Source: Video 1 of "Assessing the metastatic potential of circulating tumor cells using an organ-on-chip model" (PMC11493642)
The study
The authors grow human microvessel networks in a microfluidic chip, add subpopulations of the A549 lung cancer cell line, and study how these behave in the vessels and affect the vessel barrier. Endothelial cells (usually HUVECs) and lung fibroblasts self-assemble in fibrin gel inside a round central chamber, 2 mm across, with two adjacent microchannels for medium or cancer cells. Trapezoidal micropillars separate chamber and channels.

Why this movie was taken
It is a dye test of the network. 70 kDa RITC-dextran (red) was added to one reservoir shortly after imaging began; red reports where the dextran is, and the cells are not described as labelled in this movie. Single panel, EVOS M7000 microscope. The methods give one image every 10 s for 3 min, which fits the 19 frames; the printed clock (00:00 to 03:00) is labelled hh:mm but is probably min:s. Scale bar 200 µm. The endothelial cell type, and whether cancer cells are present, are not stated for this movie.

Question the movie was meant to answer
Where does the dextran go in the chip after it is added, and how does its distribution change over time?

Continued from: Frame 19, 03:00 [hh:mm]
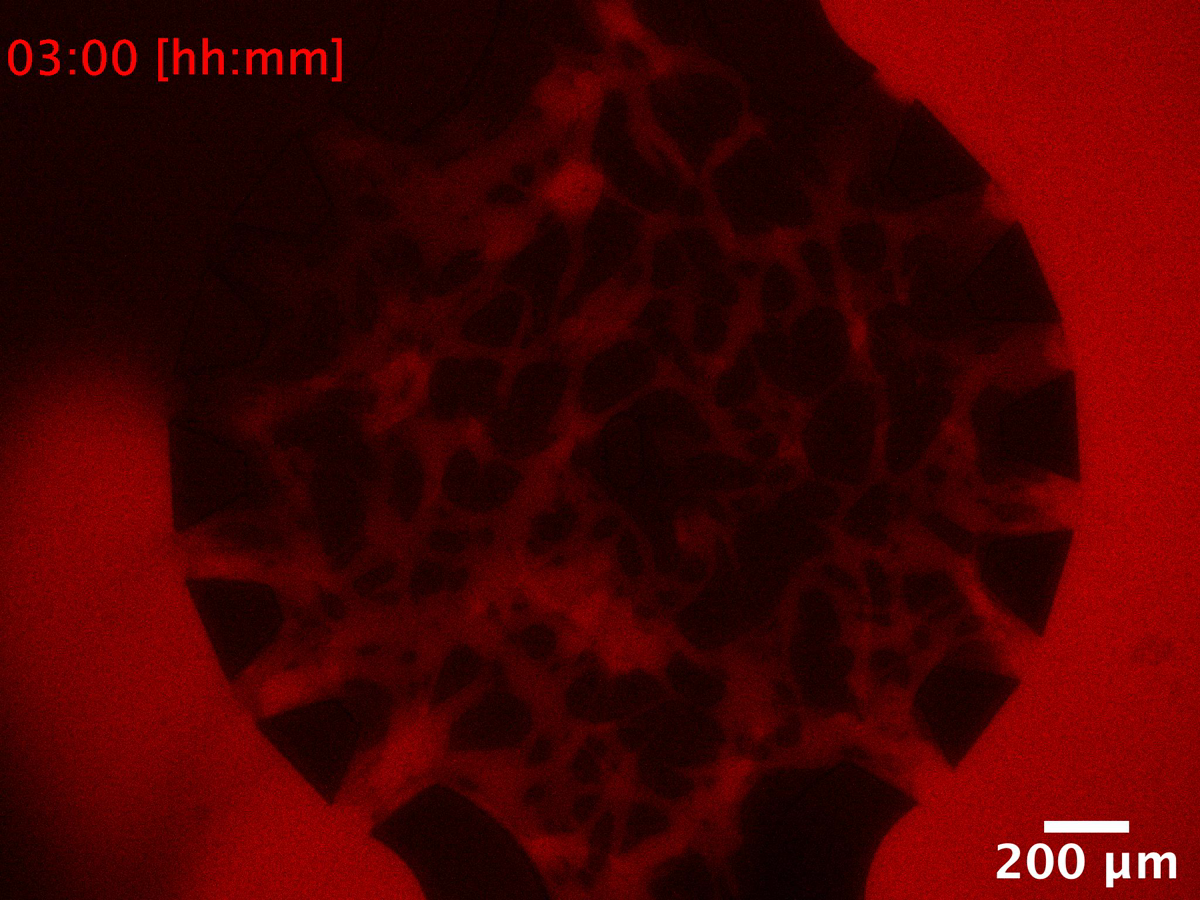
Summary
Endothelial cells form a branching bed of connected lumens, with some mouths open to the side channels. Lung fibroblasts probably support these vessels, as in similar fibrin cultures (PMC6944695). Taking the clock as min:s, the network contained no detectable dextran at 0 s. By 10 s, dextran had entered through a few neighbouring gaps and travelled about 700 µm inward, far faster than diffusion, so probably by pressure-driven flow. It left by one far-side gap at about 20 s and a second by 30 s; a third outlet appeared near 50 s, weak at first, and strengthened. Inner upper loops filled from about 50 s, then outer vessels from about 80 s, apparently through longer or narrower paths. By 130–180 s the first-filled vessels were nearly steady, while the outflow plumes merged into a pool whose edge advanced at about 2.4 µm/s. No plume left the two highest far gaps. At some upper near-side gaps dye only crept inward, at about the pace of diffusion. Most gel islands stayed dark-centred, so the endothelium probably retained most dextran over three minutes, although slow leakage remains possible.

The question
Dextran fills the near channel, enters the vessels through a few gaps, crosses the chamber and collects in the opposite channel beside the lower far gaps. The 10 s frame shows entry and the 20–40 s frames show crossing and exit. The 50–100 s frames show the inner upper loops and then outer vessels filling, and the 130–180 s frames show near-steady vessels and a growing outlet pool. The movie answers clearly where dextran goes and in what order. It answers only partly how well the vessels retain it: islands among early-filled vessels gained only about 7% of the vessel signal after 40 s, little more than the cell-free pillars, but three minutes of uncalibrated widefield images cannot give permeability.

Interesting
Few gaps carry most of the flow. Tumour cells added to a channel might therefore reach only some vessels, and shear may differ between branches. I am confident about the uneven filling, less about the cause. Bead tracking, dye from the opposite channel and confocal imaging of the mouths would test this.

The upper far vessels fill late, yet no plume leaves the two highest gaps. One vessel points straight at the next gap down, whose interior stays almost dark, while a side branch beside the pillars leads toward the lower outlets. These vessels may be dead ends, or drain by that route; I have moderate confidence that these gaps lack well-supplied mouths. A longer recording with endothelial staining and reversed pressure would help.

A broad patch below the chamber centre appeared at 20 s, grew until about 70 s as neighbouring branches filled, then held nearly constant area and brightness. A continuing leak should have kept growing, so a wide lumen or overlapping vessels is more likely. My confidence is moderate. Confocal sections with CD31 and VE-cadherin staining, plus a longer dextran series, would separate these.

